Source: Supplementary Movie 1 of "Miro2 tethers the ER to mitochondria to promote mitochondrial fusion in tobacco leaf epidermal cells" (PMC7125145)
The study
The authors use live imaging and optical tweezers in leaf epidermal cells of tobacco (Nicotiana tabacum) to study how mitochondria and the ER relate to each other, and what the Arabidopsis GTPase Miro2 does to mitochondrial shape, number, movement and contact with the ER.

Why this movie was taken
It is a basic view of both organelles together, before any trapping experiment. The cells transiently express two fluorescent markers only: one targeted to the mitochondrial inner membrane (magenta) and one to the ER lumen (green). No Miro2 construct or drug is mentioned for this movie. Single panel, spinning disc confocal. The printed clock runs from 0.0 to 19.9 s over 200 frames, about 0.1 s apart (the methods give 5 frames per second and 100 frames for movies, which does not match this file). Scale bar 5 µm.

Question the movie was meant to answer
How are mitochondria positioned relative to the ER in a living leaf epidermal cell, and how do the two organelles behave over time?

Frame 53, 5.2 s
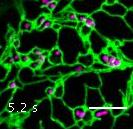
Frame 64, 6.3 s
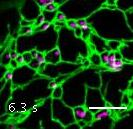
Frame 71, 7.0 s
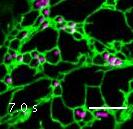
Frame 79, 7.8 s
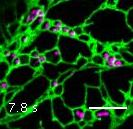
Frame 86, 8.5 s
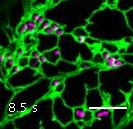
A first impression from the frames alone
Compact ER mesh simplifies to a plain tubule border after its mitochondria leave. Seen: at the start this site has dense ER, small loops and several mitochondria. The mitochondria file leftward from about 5 s, and by about 9–10 s much of the place is a simple tubule along a large empty polygon, while the right-hand and lower mitochondrial sites keep small loops. Inference: mitochondria may hold or recruit local ER complexity, or one pull may remove both. The order of events could separate these.

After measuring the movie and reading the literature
ER mesh thins as mitochondria leave, cause unclear
At one spot in one tobacco leaf cell, a compact mesh of endoplasmic reticulum thins to a plain border as its mitochondria move off while dense endoplasmic reticulum builds up about 2 µm away, which fits ordinary remodelling but does not show whether mitochondria hold the mesh in place.

What cannot be claimed comes first. This is one event at one site in one cell. No movie removes mitochondria while streaming is active, so whether mitochondria hold the ER mesh is untested. My own earlier reading, that a single ER body slid aside, failed a check: template tracks run forwards and backwards do not follow the same object.

What is seen: at the upper site ER length falls from about 15.5 to 10 and then 7.3 µm, junctions from about 11 to 5 to 3, and mitochondrial signal from about 105 to 25 to 3 pixels. Four of four thresholds agree. Two of two neighbouring mitochondrial windows keep their mesh, and landmarks are still. The first reader placed the end too early: at 9-10 s one mitochondrion still sits there in an ER loop, and the border becomes plain only after it moves to the right-hand group, about 13-14 s. Meanwhile ER brightness falls at the old place, peaks in between, then rises about 2.5 µm to the lower right, while most mitochondria leave leftwards. Dense ER there has few mitochondrial pixels beside it.

Does mitochondrial loss lead? In a wide window mitochondria halve about 1 s earlier; in a tight window both halve together. Order is undecided.

The needed control is ER-rich sites without mitochondria. Against these, departure sites show no extra ER loss by event cluster (0.02 µm, interval -0.35 to 0.40, 7 of 13 lower), though counting sites singly gives an extra 0.47 µm loss. Sites that keep mitochondria keep their ER; departures lost more in 11 of 13 clusters. Junctions also rise with mitochondrial load, and long-lived meshes number 53 windows with mitochondria and 1 without. These favour an association. Quiet cytoplasm holding both organelles would give the same numbers. One mitochondria-free mesh persists for about 15 s, so mitochondria are not always required.

In the tweezers movies, removal simplified the ER in 0 of 2. In Movie 3 the ER body kept 92% of its area, though only 83% of its brighter pixels, over half a second; Movie 2 keeps its junction and draws out a tubule. Both are short and in latrunculin.

I favour ordinary remodelling of both organelles at about 65%; the driver, presumably actomyosin, is inferred. The source paper reports close association and tethering, not this mesh change. The nearest opened paper already shows mitochondria and ER polygons reorganising together in Arabidopsis. What remains new is a single worked example.

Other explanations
1. Mitochondria hold or recruit local ER complexity (about 20%). For: junctions per 1.8 µm window rise with mitochondrial load, 0.85 -> 3.21; long-lived junction-rich windows number 53 with mitochondria, 1 without; ER falls after 69 site-level departures and rises after 67 arrivals; occupied sites keep ER while equally rich free sites decay (free 2.24 -> 1.59 µm). Against or neutral: no excess loss at departure over matched mitochondria-free sites by cluster; quiet cytoplasm would keep both organelles in place without either holding the other; ER wrapping each mitochondrion builds in the correlation; Movie 3's ER body outlasts its mitochondrion, for about half a second.
2. One pull removes both (about 10%). For: simultaneous fall in the tight window, loops trailing the last mitochondrion, published tethering. Against: dense ER builds up to the lower right while most mitochondria leave leftwards.
3. Focus, drift or display artefact (about 5%). Against: still landmarks, stable neighbour windows, 4 of 4 thresholds. A local depth change cannot be excluded in a single plane.

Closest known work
Nearest: PMC4585081 (opened, passages), Arabidopsis: mitochondria sit in ER polygons, their movement correlates with ER tubule motility, and polygon size goes with mitochondrial size. Same: ER mesh and mitochondria reorganise together. Left as new: one site followed as mitochondria leave and the mesh clears, with local ER counts; no new mechanism.
PMC5216105 (opened, passages): actin/myosin-driven ER remodelling, tethering versus crowding as alternatives. Same explanation; no departure event in the passages read.
PMC13680970 (opened, passages): organelles move independently but in coordination; ER boosters sped up only Golgi and peroxisomes. Measures motility, not mesh.
Not opened: PMC4033215 (abstract), PMC7094074 (opening), PMC11318672 (abstract).

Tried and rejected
My first reading, that one dense ER body slides 2.7 µm, rested on a brightest-point tracker and kymograph; forward and backward template tracks disagree, so it is withdrawn to 'redistribution'. Cross-correlation lag of about 8 frames (r 0.83, wide window) vanished in the tight window. Per-pixel mesh persistence missed meshes visible by eye: failed its positive control, discarded. Fixed-box ER in Movie 3 was confounded by stage motion; template tracking used to f6 only. Raw event averages replaced by matched controls with 13 event clusters.

